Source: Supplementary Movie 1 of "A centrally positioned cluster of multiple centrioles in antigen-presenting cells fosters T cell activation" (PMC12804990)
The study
The authors examine how centrioles and microtubules are organised in mouse dendritic cells (DCs) while they contact T cells, and whether this matters for T cell activation. They combine imaging, drug treatments and computer modelling.

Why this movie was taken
It follows centrioles live in early DC-T cell contacts. Mature bone marrow-derived DCs expressing CETN2-GFP (green, marks centrioles) were loaded with ovalbumin peptide, mixed with OT-II T cells that recognise it, and injected under agarose. T cells carry the calcium dye Cal520, shown in the same green (brighter when calcium rises). DNA is blue (Vybrant DyeCycle Violet). This example is a DC with two centrioles in contact with one T cell. Arrowheads point to the centrioles; the white line appears to be the DC outline. Single panel, confocal; one frame every 20 s, clock (min:s) from 00:00 to 30:00. Scale bar 10 µm.

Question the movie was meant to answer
How are the DC's two centrioles arranged relative to each other, and where in the cell are they, over time during contact with a T cell?

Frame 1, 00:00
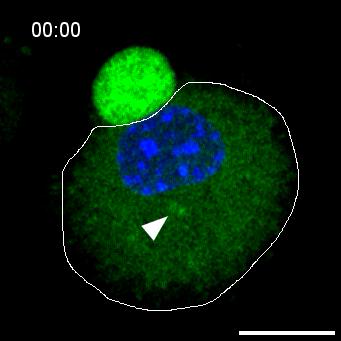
A mature dendritic cell displays ovalbumin peptide on MHC class II, and an OT-II T cell whose receptor recognises it has docked. Receptor engagement raises T cell calcium, reported by Cal520, and in T cells generally the centrosome then moves to the synapse to direct secretion. Whether the DC's centrosome does likewise is disputed: some studies report polarization to the T cell and others find none (PMC7900162). It normally consists of two centrioles in pericentriolar material that nucleates microtubules; these microtubules guide vesicle traffic, and their pull and push on the cortex and nucleus help position the centrosome. CETN2-GFP lets the experiment test whether the DC's centrioles stay paired and whether they approach the T cell.

At this moment the two cells are already in broad contact, with the roughly 8 µm T cell seated in a concavity of the much larger DC. The T cell's strong Cal520 signal is consistent with raised calcium, although without a pre-contact baseline this remains an inference. The DC nucleus lies against the contact, while the centrioles sit just behind it, about 2 µm from the cell's centre and about 10 µm from the T cell. One CETN2-GFP spot stands out above the diffuse cytoplasmic signal with a fainter partner about 1 µm away, so this is probably a close pair with one centriole nearer the focal plane. The DC's centrosome is therefore central, not docked at the synapse.

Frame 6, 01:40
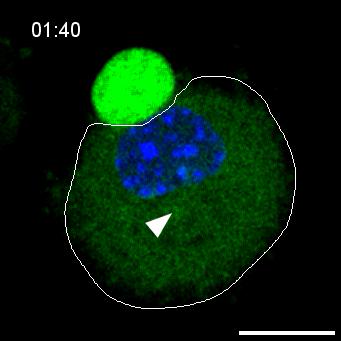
The T cell's calcium climbs further, which is what continued receptor signalling on the peptide-presenting DC would produce. Its Cal520 signal dips slightly at 00:20, brightens within the next 20 s and then stays high through 01:40, while its size and position barely change. This supports the earlier inference of raised calcium and shows that it had not yet peaked at 00:00. In T cells generally, such a sustained rise follows store release by IP3 and then calcium entry through ORAI channels, though this movie shows only the rise. The display is near saturation, so the plateau may hide further changes.

The DC's centrosome does not follow with a visible move to the synapse. The marked site stays behind the nucleus, which remains against the contact. The CETN2-GFP focus fades into the cytoplasmic signal from about 01:00, probably by drifting out of focus or bleaching, so the spacing of the two centrioles cannot be judged here.

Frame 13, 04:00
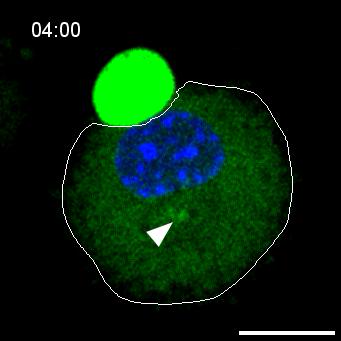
The DC's centrioles come back into view as a close pair, still far from the synapse. A faint CETN2-GFP focus returns behind the nucleus from about 02:20, flickers, and by 04:00 resolves into two weak spots about 1.2 µm apart, probably one per centriole. Its return makes bleaching an unlikely cause of the earlier fading and favours movement through the focal plane. The pair remains near the cell's middle, about 10 µm from the T cell, with the nucleus in between. Spacing that close fits two centrioles held in one centrosome, though a single plane misses any separation in depth.

The T cell's Cal520 signal rises again, most steeply between 02:40 and 03:00, and now saturates nearly the whole cell, so the earlier plateau was not the maximum. Calcium release and entry are probably still outpacing its removal, and this rise proceeds without the DC centrosome docking at the contact. The DC keeps its shape: its cytoplasmic margin moves by no more than a few tenths of a micrometre, and the larger steps of the drawn outline are redrawing. Its nucleus also stays in place, which argues against any large internal repolarisation so far.

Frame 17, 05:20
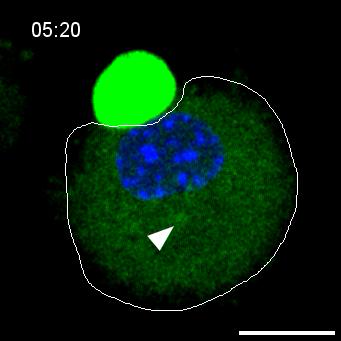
The DC keeps its centrosome near the cell's middle while the T cell goes on signalling. The CETN2-GFP focus weakens after 04:00, is almost lost at 04:40, then returns faintly by 05:20 at nearly the same place, roughly 10 µm from the T cell and behind the nucleus. Small movements through the focal plane probably explain this, and no directed travel toward the synapse is visible. Only one weak focus can be made out now, so the close pair seen at 04:00 is neither confirmed nor shown to have separated.

A balance of microtubule forces around the centrosome could hold it centrally, but microtubules are not labelled here. The T cell stays seated against the DC with saturated Cal520, consistent with sustained calcium signalling. The DC nucleus also keeps its position. The drawn outline jumps between 04:40 and 05:00 while the cytoplasm stays put, so the DC margin has not moved.

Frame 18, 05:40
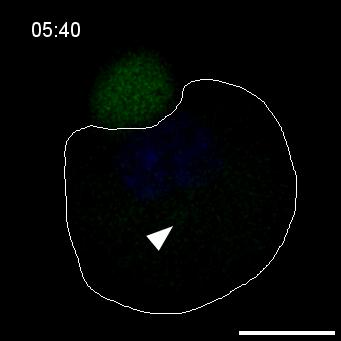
The DC and T cell probably carry on as before, with no sign that the T cell's calcium has collapsed. Cal520 dims sharply within 20 s, but the DC's DNA stain and cytoplasmic CETN2-GFP dim with it. Calcium cannot change the DNA dye or GFP in another cell, so a brief loss of illumination or focus is the likely cause. The T cell still far outshines the DC cytoplasm, which is compatible with continued signalling, but a smaller calcium change could be hidden here.

The contact itself persists: the T cell remains seated in the DC's concavity, and the DC nucleus stays against the synapse with its main chromocentres roughly where they were. A trace of CETN2-GFP may remain at the marked central site behind the nucleus, too weak to separate from noise or to show one centriole or two. This interval therefore gives no evidence that the centrosome moved toward the T cell or that its centrioles separated.

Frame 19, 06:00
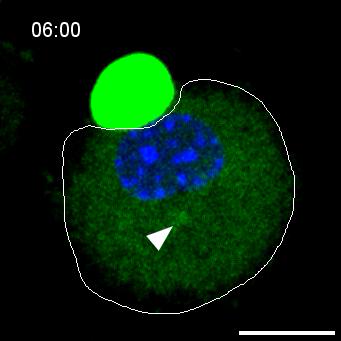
The T cell is still in a high-calcium state and the DC still holds its centrosome centrally, so the apparent drop at 05:40 was not a biological event. Within 20 s Cal520 is saturated again, while the DC's DNA stain and cytoplasmic CETN2-GFP recover in step. Their joint recovery confirms a passing loss of illumination or focus. A brief calcium dip hidden within it cannot be ruled out, but nothing here requires one.

A faint CETN2-GFP focus is visible again at the marked site, about 3 µm behind the nucleus and still roughly 10 µm from the T cell. The centrosome has therefore made no net approach to the synapse after six minutes of contact, even though the T cell is evidently responding. The focus looks single, which fits two centrioles lying close together or one out of plane. The nucleus, with its chromocentres sharp again, still lies between centrosome and contact, so the DC's internal layout is unchanged.

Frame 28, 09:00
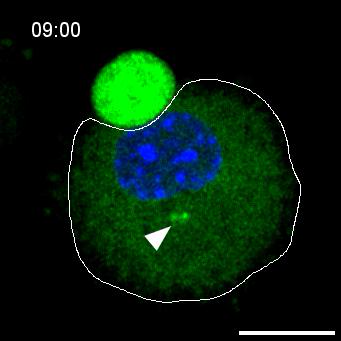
The DC's two centrioles now appear clearly as a close pair, still held near the cell's middle. The marked site begins to look double from about 07:00, and by 08:00 to 09:00 CETN2-GFP resolves into two spots about 1.2 µm apart, much like the pair seen at 04:00. That repeated spacing suggests the centrioles remain associated within one centrosome. Their brightening probably reflects movement into focus, since the cytoplasmic signal barely changes. They still sit about 10 µm from the T cell, about 2 µm behind the nucleus, so there has been no docking at the synapse.

The T cell's calcium signal dips at the end of this interval. Cal520 holds near saturation to 08:20, drops slightly by 08:40 and further by 09:00, and unlike at 05:40, the DC's DNA and CETN2-GFP signals do not dim with it. The dip could be a real fall in calcium, though a focal shift could contribute because the centrioles are at their sharpest in the same frame. Forty seconds is too short to tell a lasting decline from a fluctuation. The signal remains high and the contact intact, so signalling has probably not stopped.

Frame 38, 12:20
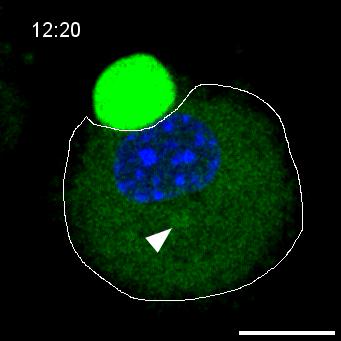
The T cell's calcium signal recovers: Cal520 regains most of its brightness by 09:20 and is almost uniformly saturated from 10:40 to 12:20. The dip at 09:00 was therefore brief, either a small calcium fluctuation or a focal change, and receptor signalling from the peptide-presenting DC probably continues. Naive CD4 T cells touching antigen-presenting cells show fluctuating rather than flat calcium in other work (PMC3784497).

The DC still keeps its centrosome central, roughly 10 µm from the T cell and just behind the nucleus. The centriole pair is clear to 09:20, fades by 09:40, returns faintly at 11:00 and from 11:40 to 12:00 as two spots about 1.1 to 1.2 µm apart at the same site, then is barely detectable at 12:20. That reappearance favours movement through the focal plane over centriole loss or travel to the synapse, and the unchanged spacing suggests the centrioles stayed together while out of view. Nucleus and T cell shift together by only about 0.3 µm, probably drift, so sustained T cell calcium still coincides with no visible DC centrosome docking.

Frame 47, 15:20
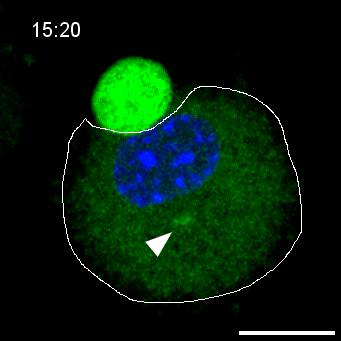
The DC keeps its two centrioles together in a central centrosome while the T cell's calcium signal eases. CETN2-GFP returns at the marked site by 12:40, blurs from 13:00 to 13:40, and from 14:00 to 15:00 shows two spots about 1.2 to 1.3 µm apart. By 15:20 they form a short, elongated focus that may still be double. This matches the spacing seen at 04:00 and 09:00, which supports a lasting association rather than separation. The pair lies just behind the nucleus, still about 10 µm from the T cell, so half the recording has passed without docking.

Cal520 stays near saturation until about 14:00, then falls to a low at 15:00, leaving the T cell mottled but still bright at 15:20. The DC's DNA stain does not dim, so illumination loss is unlikely. Calcium may be declining through extrusion or reduced entry, but the centrioles also sharpened when Cal520 dipped at 09:00, so a shared focal shift could contribute. The contact remains intact, and signalling has not evidently ended.

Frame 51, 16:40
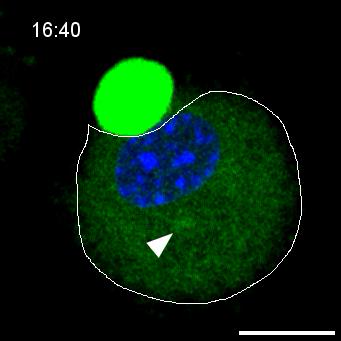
The T cell renews its high-calcium state, so the decline at 15:20 was a temporary easing. Cal520 stays mottled through 16:00, then rises within about 40 s to saturate the whole cell at 16:40, while the DC's DNA stain holds steady. The T cell remains seated against the peptide-presenting DC, so continued receptor signalling probably drives repeated calcium release or entry. My suggestion of a shared focal shift now looks weaker: the centriole focus was faint while Cal520 was low at 16:00, and sharpened at 16:20 as Cal520 rose.

The DC's centrosome stays central, behind the nucleus and about 10 µm from the T cell. CETN2-GFP fades at 15:40, returns at 16:20 as a short elongated focus, probably the close pair, and is barely visible at 16:40. The fresh calcium rise thus brings no visible centriole separation or docking. The outline's sudden inward step at 16:40 is mostly redrawing, since cytoplasm and nucleus barely change.

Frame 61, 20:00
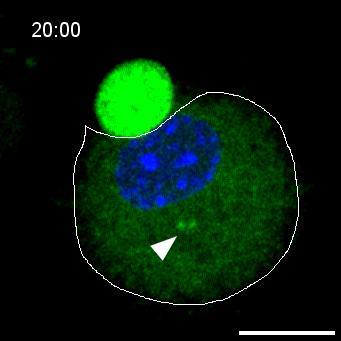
The DC still holds its two centrioles as one close pair near the cell's middle, while the T cell's calcium signal begins to ease again. CETN2-GFP is a faint focus at 17:20, looks double by 18:20, and by 20:00 shows two distinct spots about 1.2 µm apart. That spacing has now recurred across 16 minutes, which points to a stable link between the centrioles, perhaps linker proteins or shared pericentriolar material, neither labelled here. The pair remains about 2 to 3 µm behind the nucleus and about 10 µm from the T cell, so the centrosome has not docked.

Cal520 saturates the T cell through 19:00, then falls, first at the side away from the DC. The DNA stain holds, so calcium may really be declining, but thinner edges would also desaturate first. Because the centrioles are again sharp during a dip, as at 09:00, I dismissed a shared focal shift too readily at 16:40. The contact remains intact.

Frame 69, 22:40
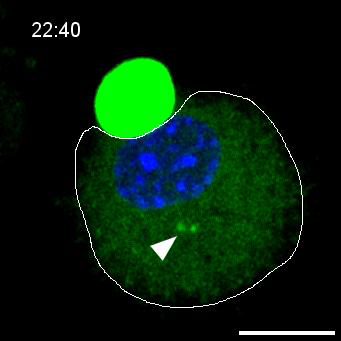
The T cell re-enters a high-calcium state while the DC keeps its centriole pair in place, so the easing at 20:00 was another temporary dip. Cal520 falls slightly further at 20:20, recovers by 21:00, then saturates the whole cell from 21:20 to 22:40, while the DC's DNA stain holds steady. The centrioles stay in focus through both dip and recovery, so the shared focal shift I revived at 20:00 now looks unlikely. Repeated dips and rises fit fluctuating calcium release and entry under continued receptor signalling, though saturation hides the peak.

CETN2-GFP shows both centrioles almost continuously here, about 1.2 to 1.3 µm apart, which strengthens the case for a lasting link. They shift and tilt by only a few tenths of a micrometre, about 2 to 3 µm behind the nucleus and more than 10 µm from the T cell. Renewed T cell calcium therefore still occurs without DC centrosome docking.

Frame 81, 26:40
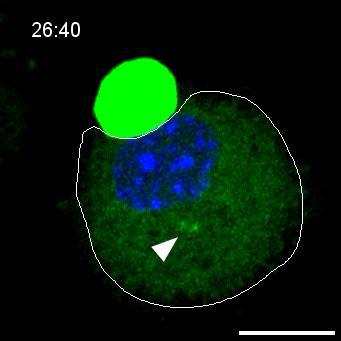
The T cell holds its high-calcium state while the DC's centriole pair stays where it was. Cal520 saturates the whole T cell from 22:40 to 26:40 with no visible dip like those near 15:20 and 20:20. This fits continued calcium entry under receptor signalling, although saturation would conceal smaller fluctuations. The T cell's outline changes slightly, but it remains firmly seated against the DC.

CETN2-GFP shows two centrioles through 26:00, then more faintly at 26:40, still about 1.2 to 1.3 µm apart. The pair tilts slightly around 25:20 and largely returns by 26:00, so the centrioles probably jostle within a shared centrosome rather than separating. The late dimming probably reflects a small focal shift. The pair remains 2 to 3 µm behind the nucleus and about 10 µm from the T cell, so nearly 27 minutes of contact have produced no docking. A balance of microtubule forces could maintain that central position, but this movie does not show microtubules.

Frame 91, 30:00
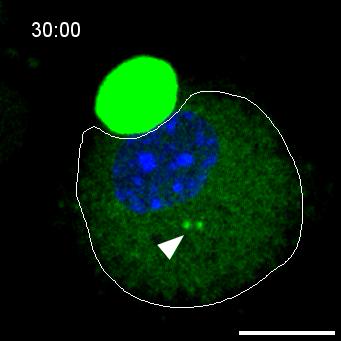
The DC ends the half hour with its two centrioles still paired in a central centrosome. CETN2-GFP stays weaker through 27:40, then from 28:00 shows two compact, similarly bright spots that persist to 30:00 apart from a brief dimming at 28:40, which supports focal shifts as the cause of the fading here and at 26:40. They lie about 1.3 µm apart, close to every spacing measured since 04:00, so a lasting physical link is likely, though separation in depth is unseen. The pair sits 2 to 3 µm behind the nucleus and nearly 11 µm from the T cell, slightly farther than at the start.

The centrosome has not been wholly still. Since 00:00 it has slid about 2 µm sideways relative to the nuclear centre, along the side of the nucleus facing away from the T cell, while remaining within about 3 µm of the cell's centre. That fits a centrosome positioned by the whole cell body rather than pinned to one spot on the nucleus, but the forces are not shown.

The T cell stays in contact with Cal520 saturated; it and the nucleus shift together by about 0.2 µm, probably drift. In this cell, then, sustained T cell calcium signalling did not require the DC centrosome to dock. Microtubules radiating from a central centrosome could still serve the synapse, but that remains a guess.

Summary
A peptide-presenting DC engages an OT-II T cell's receptors, raising calcium in the T cell, while the DC's own centrosome stays central instead of moving to the synapse. The cells are already in contact at 00:00. Cal520 brightens by 01:40 and saturates by 04:00. It then stays high, with dips around 09:00, 15:00–16:00 and 19:20–20:40 that each recover, and it is saturated at 30:00. The drop at 05:40 was probably optical, because DC signals fell with it.

CETN2-GFP shows one bright spot with a faint partner at first, then two centrioles about 1.1–1.4 µm apart, seen best at 08:00–09:20, 14:00–15:00, 20:00–26:00 and 28:00–30:00. Between these times the focus fades and returns nearby, probably through small movements in depth. The pair lies 2–3 µm behind the nucleus, which stays against the contact. Over the half hour it slides about 2 µm sideways relative to the nucleus, but not toward the T cell. Microtubule forces may hold the centrosome centrally, but microtubules are unlabelled.

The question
The DC's two centrioles lie side by side as a close pair near the cell's middle, behind the nucleus and 10–11 µm from the T cell. The two are distinct at 09:00, 20:00 and 30:00, with similar spacing each time, and the distance to the contact grows slightly if anything, from about 10.1 µm at 00:00 to 10.8 µm at 30:00. The movie answers the position part clearly for this cell, since every visible focus lies within about 3 µm of the cell's centre. It answers the pairing part well but not continuously: at 05:20 and 12:20 the spacing cannot be judged, and separation in depth is never seen. Because contact predates 00:00, earlier movement is also unknown. One cell cannot show how general this is. In the study's Supplementary Movie 2, a DC touching several T cells likewise keeps two centrioles together, about 0.9–1.1 µm apart. Earlier reports disagree on whether DC centrosomes polarize to T cells (PMC7900162).

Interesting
The DC nucleus stays pressed near the contact, between centrosome and T cell. It might obstruct docking, or its position might follow from forces centring the centrosome. The centrosome's sideways slide relative to the nucleus, while it keeps near the cell's centre, mildly favours centring by the whole cell body. The arrangement is certain in this plane; its cause is a guess. Depleting LINC complex proteins or enucleating DCs, then tracking centrioles, would test this.

The centrioles keep a gap of over 1 µm. In HeLa cells, mother and daughter more than 0.75 µm apart count as disengaged (PMC11876316), while in several human cell lines centrosomes count as split only beyond 1.5 µm (PMC5918241). This pair therefore looks disengaged but still held together, perhaps by rootletin linkers. I am fairly confident of the spacing but unsure of the tether. Expansion microscopy with mother-centriole markers, rootletin depletion and microtubule depolymerisation could separate the possibilities.

T cell calcium dips and recovers several times without visible loss of contact. Naive CD4 T cells show such calcium fluctuations on antigen-presenting cells in other work (PMC3784497). Here they could reflect fluctuating receptor engagement or ORAI entry. Confidence is moderate for the dips and low for their cause, because saturation and focus affect Cal520. Ratiometric, unsaturated 3D imaging with ORAI or MHC class II blockade would test it.

